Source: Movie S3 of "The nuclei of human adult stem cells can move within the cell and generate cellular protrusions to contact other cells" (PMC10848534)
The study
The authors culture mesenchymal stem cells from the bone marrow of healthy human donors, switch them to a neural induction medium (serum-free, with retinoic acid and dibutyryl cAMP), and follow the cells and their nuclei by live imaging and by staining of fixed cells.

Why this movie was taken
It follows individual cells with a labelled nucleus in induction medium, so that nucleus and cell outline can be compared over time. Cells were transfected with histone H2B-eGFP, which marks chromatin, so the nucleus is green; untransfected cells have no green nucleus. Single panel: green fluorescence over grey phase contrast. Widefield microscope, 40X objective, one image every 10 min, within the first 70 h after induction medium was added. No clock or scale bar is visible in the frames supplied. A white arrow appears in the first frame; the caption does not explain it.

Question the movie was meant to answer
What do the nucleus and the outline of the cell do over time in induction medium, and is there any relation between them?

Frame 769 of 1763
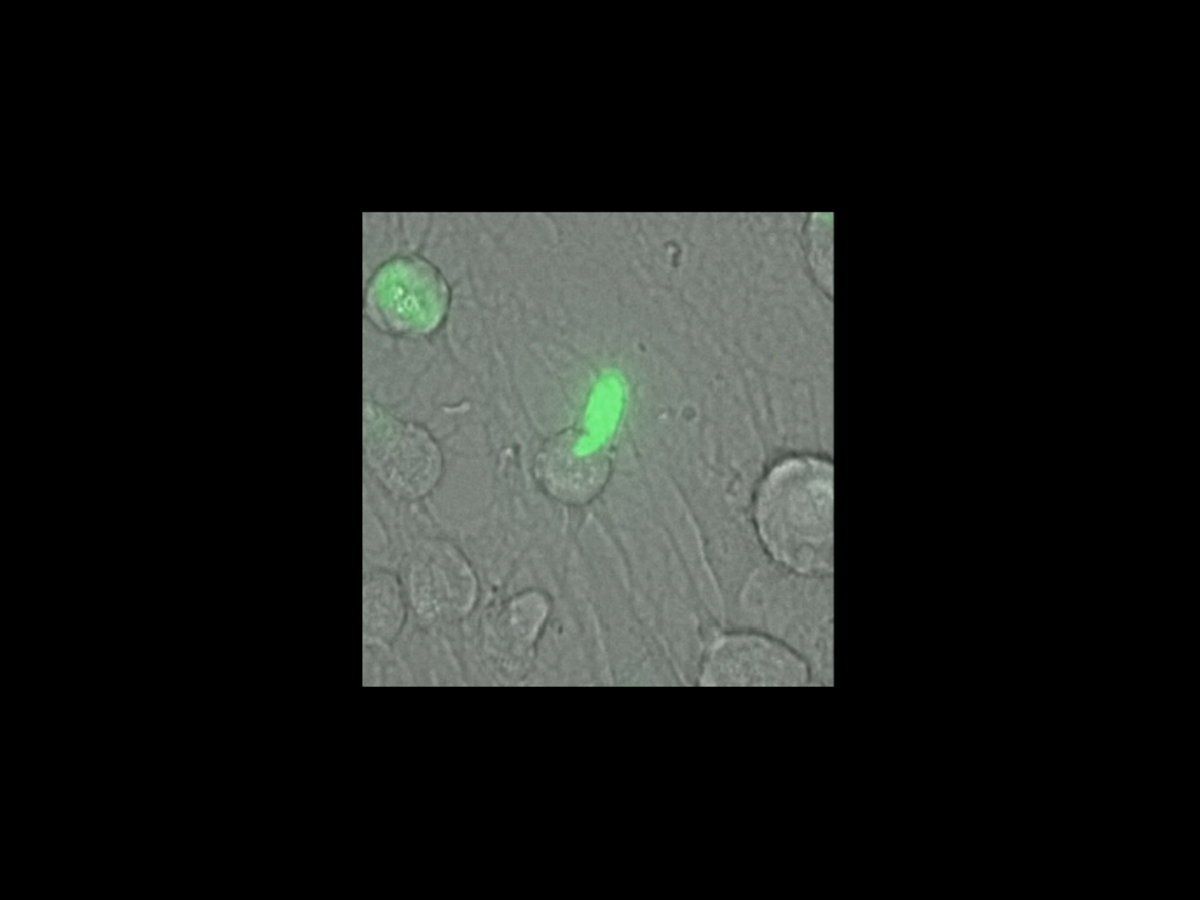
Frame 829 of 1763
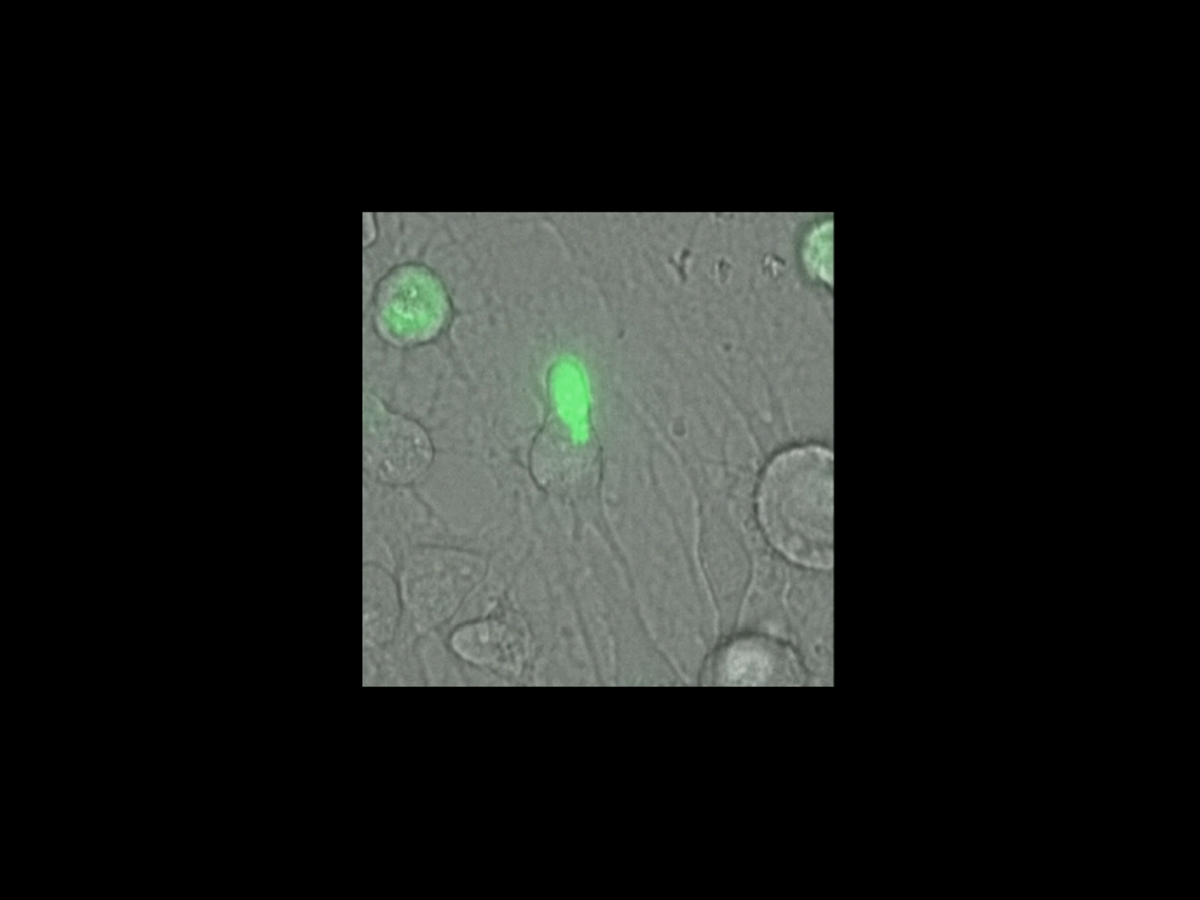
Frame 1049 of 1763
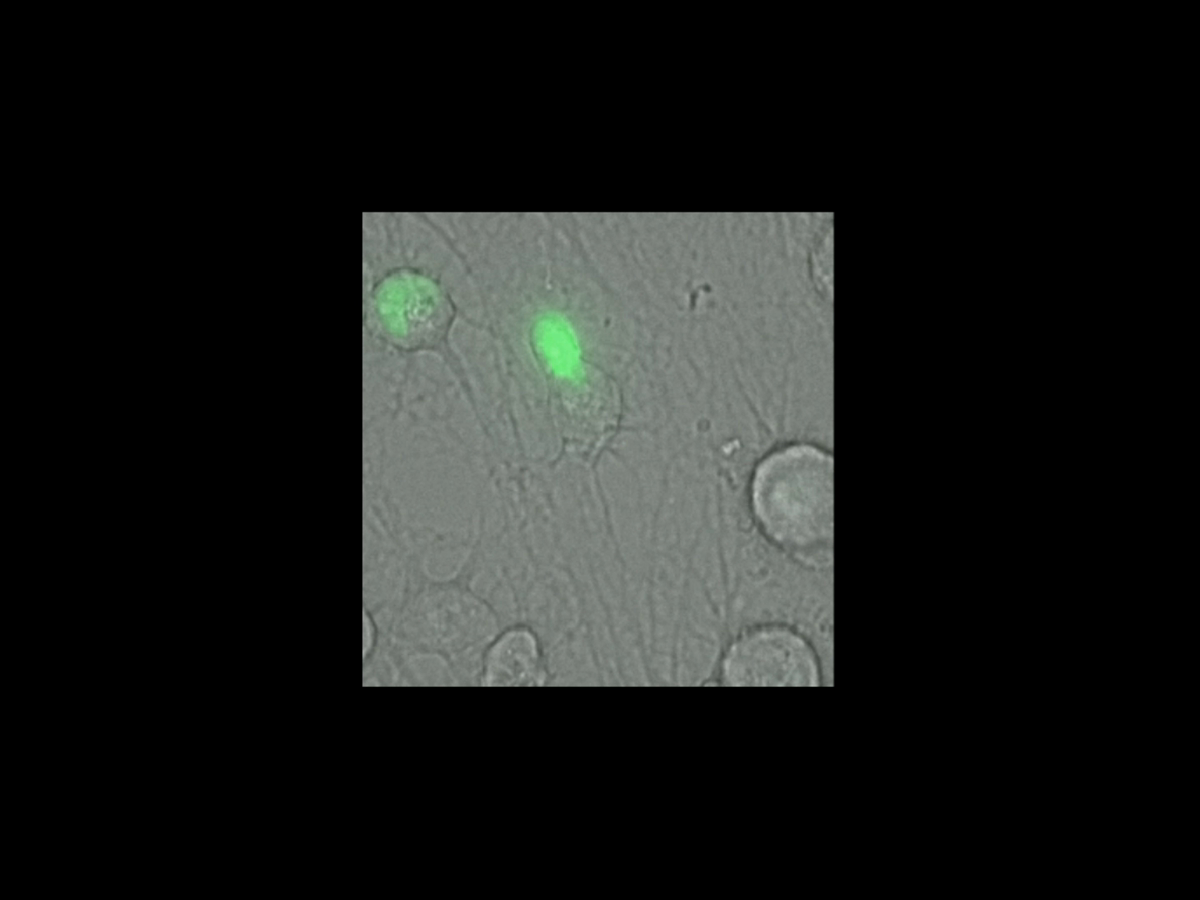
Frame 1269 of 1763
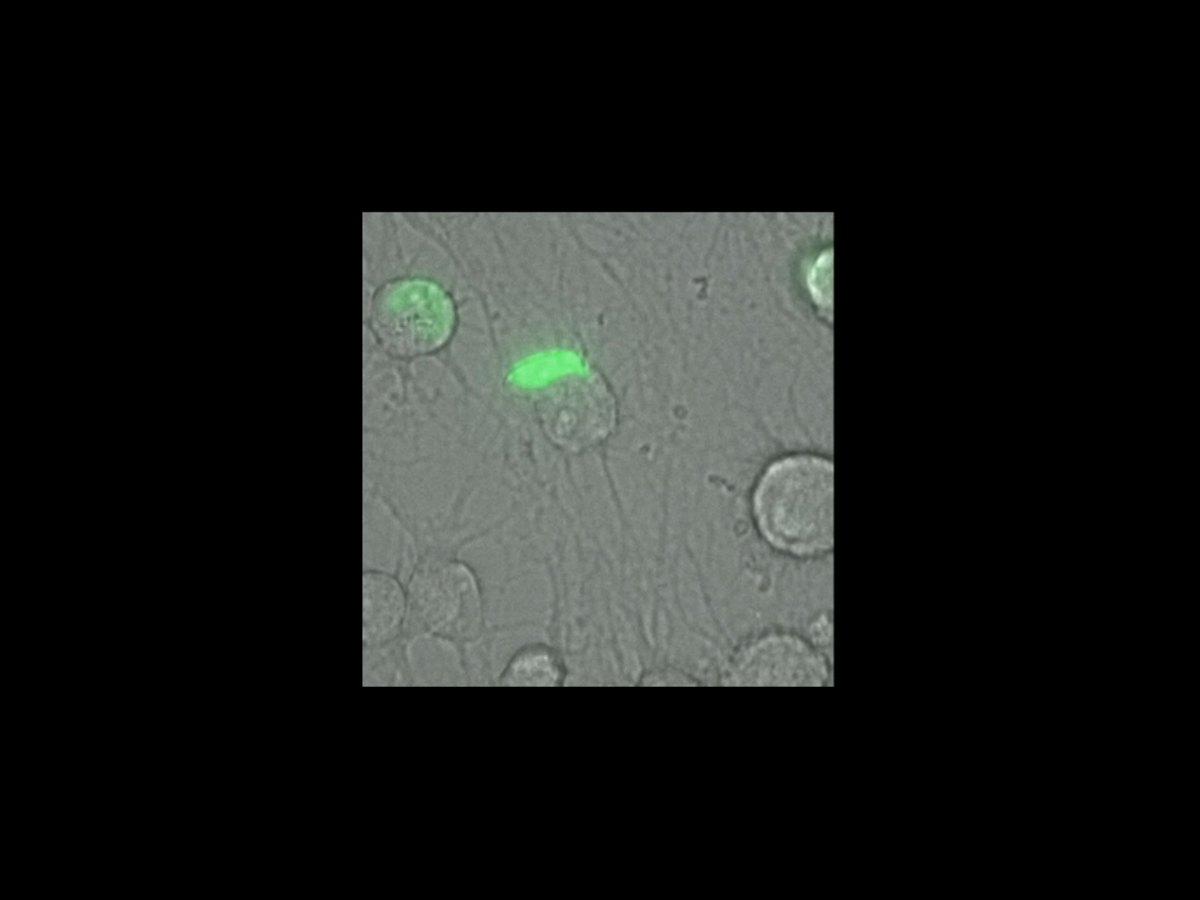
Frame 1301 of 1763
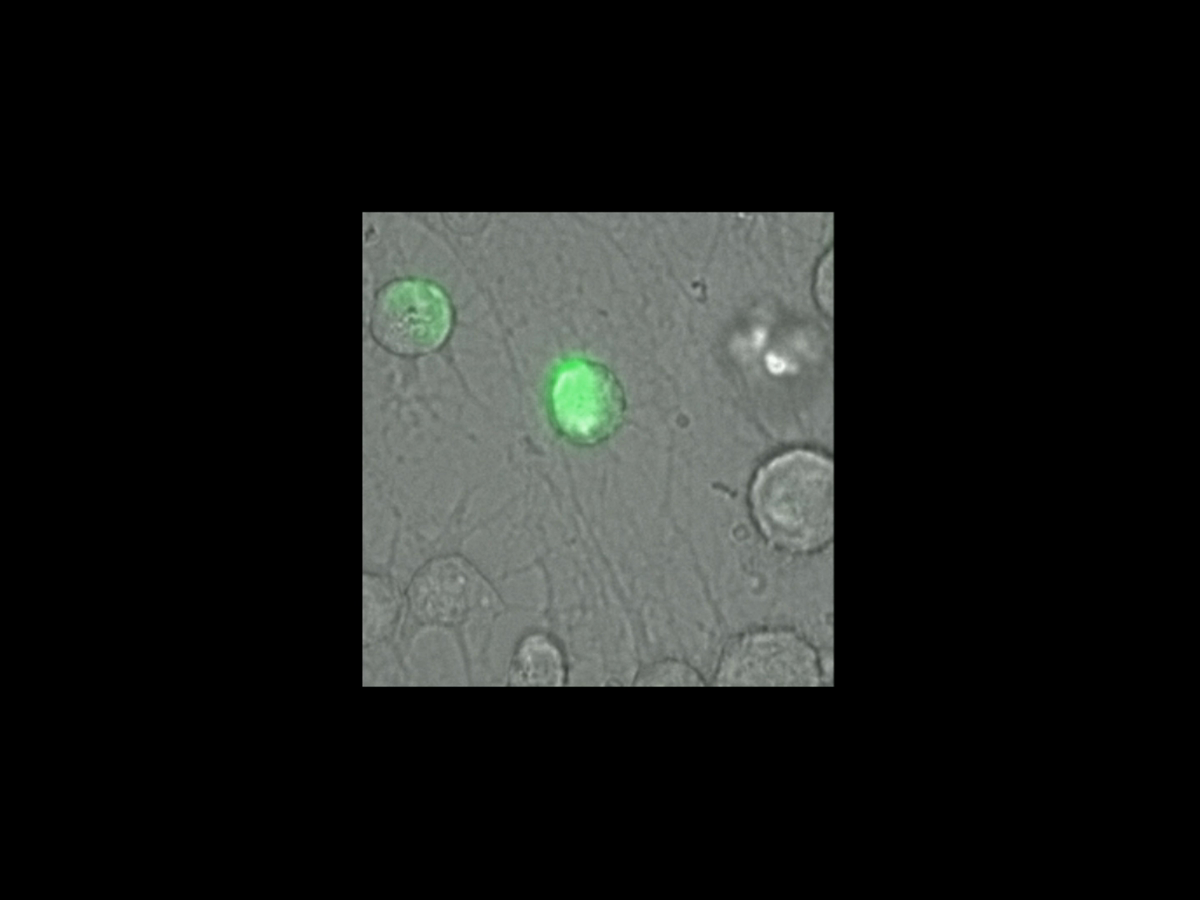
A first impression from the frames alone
Nucleus held almost entirely outside the rounded cytoplasm for many hours without being expelled. From about frame 755 to 1269 (roughly 20 h if the frames are evenly spaced), most of the chromatin lies in a narrow, close-fitting lobe joined to the granular body by a neck. A fine border runs around the lobe, so membrane probably still encloses it. The cell later becomes compact and partly re-spreads, so the state is reversible. It resembles a stalled enucleation, as in erythroblasts or cells treated with actin drugs, but without loss of the nucleus. The background does not predict so long a separation. Blurred chromatin beyond the border at frames 1358-1417 suggests that a lobe also forms out of the focal plane later.

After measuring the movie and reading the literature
Nucleus sits in a bulge outside the cell
In one human bone-marrow stem cell kept in neural induction medium, the nucleus spent many hours in a bordered bulge beside the rounded cell body and later came back against it, which is the main result the authors already report and illustrate with this very cell.

Untested first: no membrane label, live depth stack, inhibitor or serum-free uninduced control exists here, so the cause, and membrane all round this lobe, cannot be settled.

The finding concerns one bright H2B-eGFP cell whose nucleus seems to lie outside its rounded cytoplasm for many hours. The observation holds in that 1 cell. Between frames 604 and 730 the cell rounds into a granular ball with the elongated nucleus at one side. From about 727 to 1279, almost every sampled phase frame shows a smooth lobe with its own border attached to the ball. Circles fitted to the ball leave a median of 82% of the nuclear mask outside (50 fits), though about 8 of 32 displayed fits were bad. The narrow neck is clear only to about frame 856. Near 1291-1321 the nucleus overlies the ball, with a blur that fits a change of height. The nucleus is never lost.

On the Methods cadence the phase lasts about 20.5 h. Fig. 1B conflicts: panels that match frames 706 to 751 are labelled 5 h 10 min apart. Only 'many hours' is secure.

Similar bulges appear in 3 of 3 induced movies opened, strongly in both cells of S15 and partially in S13 and S10. The 1 uninduced cell followed shows none, but it stays flat in serum.

Stalled enucleation is not supported: no progressive constriction, no loss in 5 induced cells, and the nucleus returns. The reader's narrower suggestion, that the cell still encloses the nucleus, fits the fixed-cell tubulin rim, sparse actin and lamin lining. I expected the nucleus to be left behind by retracting cytoplasm, but it moved outward about 45 px at 700-790 while the body moved less. The registration was imperfect, so push, retraction or both remain open.

This is the paper's headline result. The caption of this movie states it, Fig. 1B pictures this cell, and Fig. 7 pictures two other cells with protruding nuclei over about 18 h. The same group described transient nucleus-driven protrusions in 2022 (PMC9712539). What remains is a dwell time and a fraction outside for one cell, with an uncertain clock.

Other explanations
1. Stalled enucleation (first reader), about 5%. For: outward lobe and early chromatin neck. Against: no progressive constriction (neck broadens), no loss in 5 of 5 induced cells followed, the nucleus returns, protrusion rim has tubulin and little actin in fixed cells. No molecular test here.

2. Pure projection effect, about 5%. For: widefield; Fig. 3B depth coding has the protrusion lower than the body. Against: own outline without granules, and true protrusions in confocal Fig. 3.

3. Stress or serum-withdrawal rounding as the cause: open, perhaps 40%, compatible with the description. For: many cells round up and debris accumulates. Against: the cell stays attached and mobile to the end. The S1 control is in basal serum medium, so it cannot separate the drugs from serum removal.

4. Cytoplasm retracting from a stationary nucleus: weakened by a check (nucleus moves outward about 45 px at 700-790). A mixture of both motions remains possible.

5. Two overlapping cells, under 2%: both parts arise from one cell by continuous change (604-730).

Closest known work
Nearest: PMC10848534 (source, opened): same cell, same state, pictured and captioned; differs only in giving no dwell time or fraction outside.

PMC9712539 (opened by passages): same group, 2022. Nuclei of H2B-GFP hBM-MSC intermediate cells become finger-shaped and generate transient cellular protrusions (their Fig. 5, Video S7). Same phenomenon; described as transient.

PMC6779744 (opened by passages): MSC nuclei limit migration through pores and stay behind; a different phenomenon.

PMC11529606, PMC7366696, PMC3614867 (not opened; abstracts): erythroblast enucleation, in which the nucleus is expelled; not seen here.

PMC2010838 (not opened; abstract): cytochalasin B plus centrifugation to make karyoplasts; forced removal.

Left as new: only a dwell time and a fraction outside for one cell.

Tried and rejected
Against my own reading: (a) cytoplasm retracting from a stationary nucleus, dropped as sole cause after; (b) about a quarter of displayed circle fits were wrong; (c) a lasting thin neck is contradicted after about frame 856-1100; (d) the Fig. 1B clock conflicts with the 10-min cadence. A first registration script failed with a version error and was rerun. Dwell time in S10, S13 and S15 was not measured, only sampled as stills. Searches for a drug-induced stable nuclear lobe found no closer open paper, which is weak evidence from a title and abstract search.

